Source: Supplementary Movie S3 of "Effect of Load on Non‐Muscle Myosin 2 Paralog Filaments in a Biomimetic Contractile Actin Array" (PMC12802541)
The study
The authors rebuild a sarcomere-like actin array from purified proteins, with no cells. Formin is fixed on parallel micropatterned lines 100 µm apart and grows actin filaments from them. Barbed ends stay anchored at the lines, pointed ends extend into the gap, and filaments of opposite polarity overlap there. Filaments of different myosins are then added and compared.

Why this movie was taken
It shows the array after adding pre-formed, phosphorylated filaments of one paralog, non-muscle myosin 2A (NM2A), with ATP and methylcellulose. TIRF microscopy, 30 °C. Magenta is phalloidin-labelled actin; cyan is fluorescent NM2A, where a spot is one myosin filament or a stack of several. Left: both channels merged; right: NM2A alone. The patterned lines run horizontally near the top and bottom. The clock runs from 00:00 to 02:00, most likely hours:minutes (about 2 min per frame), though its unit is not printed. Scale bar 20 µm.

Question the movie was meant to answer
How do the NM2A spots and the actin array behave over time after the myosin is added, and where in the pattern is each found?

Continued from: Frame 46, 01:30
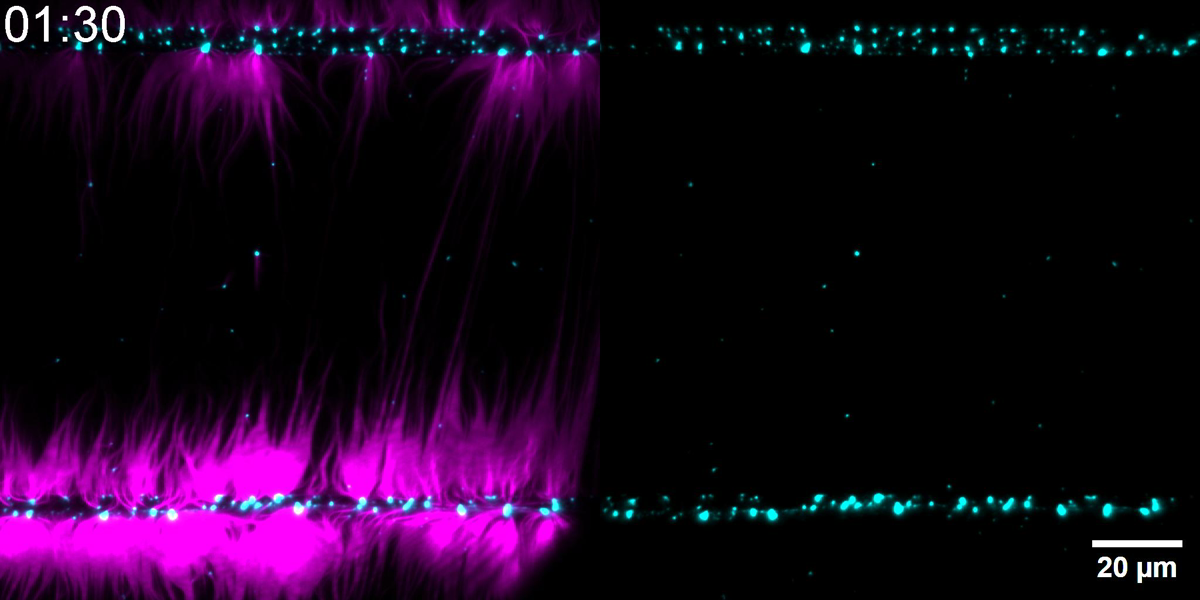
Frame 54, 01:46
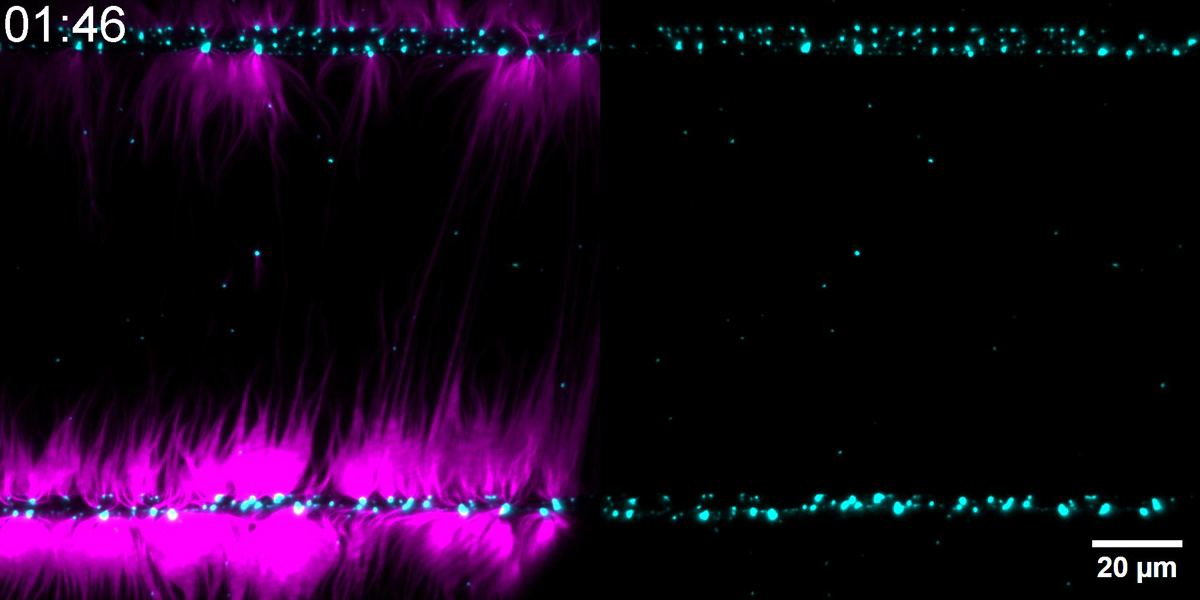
Contraction is now down to single NM2A filaments walking home at their own pace, with too few left to pull much actin.

On the left slack filament, one spot sat nearly still for about 6 min, then climbed about 13 µm in 10 min. Such repeated pausing suggests intermittent engagement or an opposing filament finally released. A neighbour on other loose upper-line actin rose about 13 µm without stopping, roughly 1.5 µm per 2 min.

Around the right-hand strands, one spot descended about 12 µm in uneven steps. Another, slightly higher, drifted down about 3 µm, then turned and climbed about 8 µm with a pause, so both polarities are probably within its reach, though not necessarily within one bundle. The strands still span, but both dimmed and a filament splayed off one of them. Actin near the lines did not dim, so unbundling or loss of filaments is likelier than general bleaching.

New spots keep appearing in the gap: one descended about 12 µm at the far right, one climbed about 8 µm, and one bright one barely moved, probably stuck or lacking a usable track. Line clusters hardly changed, consistent with NM2A retained near barbed ends.

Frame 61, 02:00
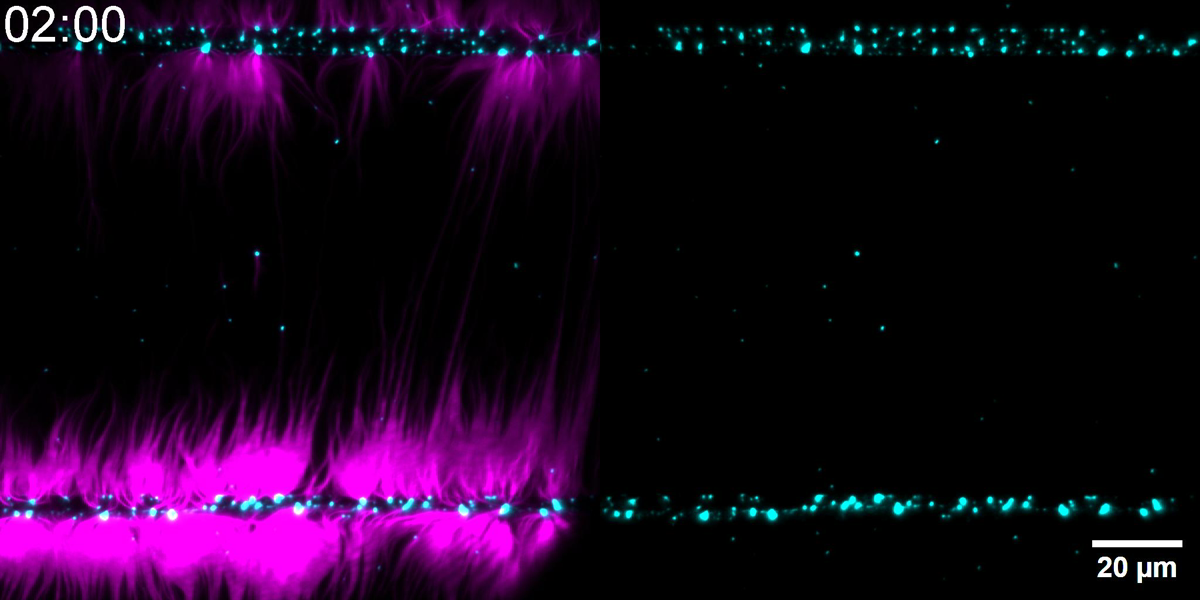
The array has reached a slow, nearly exhausted end state: individual NM2A filaments keep walking toward barbed ends, but bulk contraction does not resume. On the right-hand strands, one spot descended about 16 µm in uneven steps while a slightly higher one climbed 14 µm at a steady 2 µm per 2 min, so both polarities still operate there. The far-right spot descended about 19 µm, and one on loose upper-line actin rose about 17 µm to the line's edge.

A bright spot that appeared in the lower gap by 01:48 sat for about 4 min, then climbed about 5 µm, suggesting binding from solution before finding a usable track. The bright upper-gap spot I had called probably stuck also climbed about 4 µm after a pause, so it was only held temporarily. Two mid-gap spots, one with its actin wisp, stayed fixed.

Line clusters hardly changed. NM2A has largely relocated to the barbed-end lines, leaving actin as line-anchored brushes with a few dim spanning strands.

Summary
In this purified array, formin anchors actin barbed ends at two lines, and bipolar NM2A filaments use ATP to walk toward those ends. Heads gripping opposite polarities pull against each other, so NM2A both transports itself and hauls actin.

At 00:00, small NM2A spots were scattered along bundles spanning the gap. By 00:04–00:14, many had moved to the lines, most thin actin had disappeared from the gap and a few straight cables remained under apparent tension. Spots merged into nodes that towed actin tufts. From 00:18 to 00:42, cable after cable tipped toward one line, and the spots detected in the gap fell to about a tenth of their starting number. The central cable's upper end, hanging on thin tethers, was dragged away and then reeled back; its node ran unevenly into the lower brush. Around 00:50 a taut filament parted and its loose end drew back toward the upper line. By 00:58, most NM2A was at the lines, and the lower line's streak coarsened into separate clusters by 01:14. Afterward, sparse spots kept walking both ways, some pausing or reversing, but bulk contraction did not resume. The array ended as two line-anchored actin brushes joined by a few dim strands.

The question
The movie answers this clearly for location and partly for mechanism. NM2A spots begin dispersed in the gap (00:00), travel to both lines with or without towed actin (00:14, 00:28), and end as stable clusters there (01:14, 02:00), leaving few in the gap. The actin first coarsens into taut cables, then mostly separates into brushes with free ends, densest at the lower line; a few thin strands still span the gap at 02:00.

Travel in both directions fits barbed-end-directed walking on anchored filaments of two polarities, but filament polarity and load were not visible. Actin near the lines brightened from about 00:28 onward while the gap emptied, so uniform bleaching cannot explain the later loss; lifting out of the TIRF field may still exaggerate it. The authors describe severing and retraction with NM2A. In their companion NM2B movie, straight bundles still cross the gap after two hours, and on α-actinin-crosslinked arrays NM2A leaves the bundles in place. These arrays differ in starting actin, so they are not matched controls.

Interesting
1. Single spots paused for minutes, then ran, and one that had reversed on a thin left bundle ran about 36 µm home (00:42–00:58). This could mean intermittent engagement or a contest between opposite polarities. The motion is clear, the cause uncertain. Test: label barbed ends, or use arrays anchored at one line only.

2. The central node jumped from about 2 to 6 µm per 2 min just as the cable's upper end turned back, then moved at 4–6 and slowed in the brush. Losing opposing filaments, then crowding, could explain this; I am moderately confident. If the clock is hours:minutes, as the two hours given for the matching NM2B movie suggests, the peak is about 50–55 nm/s and the fastest small spots about 70 nm/s. Single NM2A filaments averaged 133 ± 75 nm/s in 0.5% methylcellulose at 30 °C [PMC5829915], so a loaded node is plausibly slower. Test: cut opposing actin by laser while tracking nodes.

3. Actin running along the lower line at 00:28 was largely gone on the left by 01:14 and right of centre by 01:30, leaving a dark band dotted with NM2A clusters. Motors may clear actin near the anchors yet remain on short filaments, or stick to the surface. Confidence is low. Test: add fresh actin, photobleach NM2A to measure exchange, or block the motors with blebbistatin.

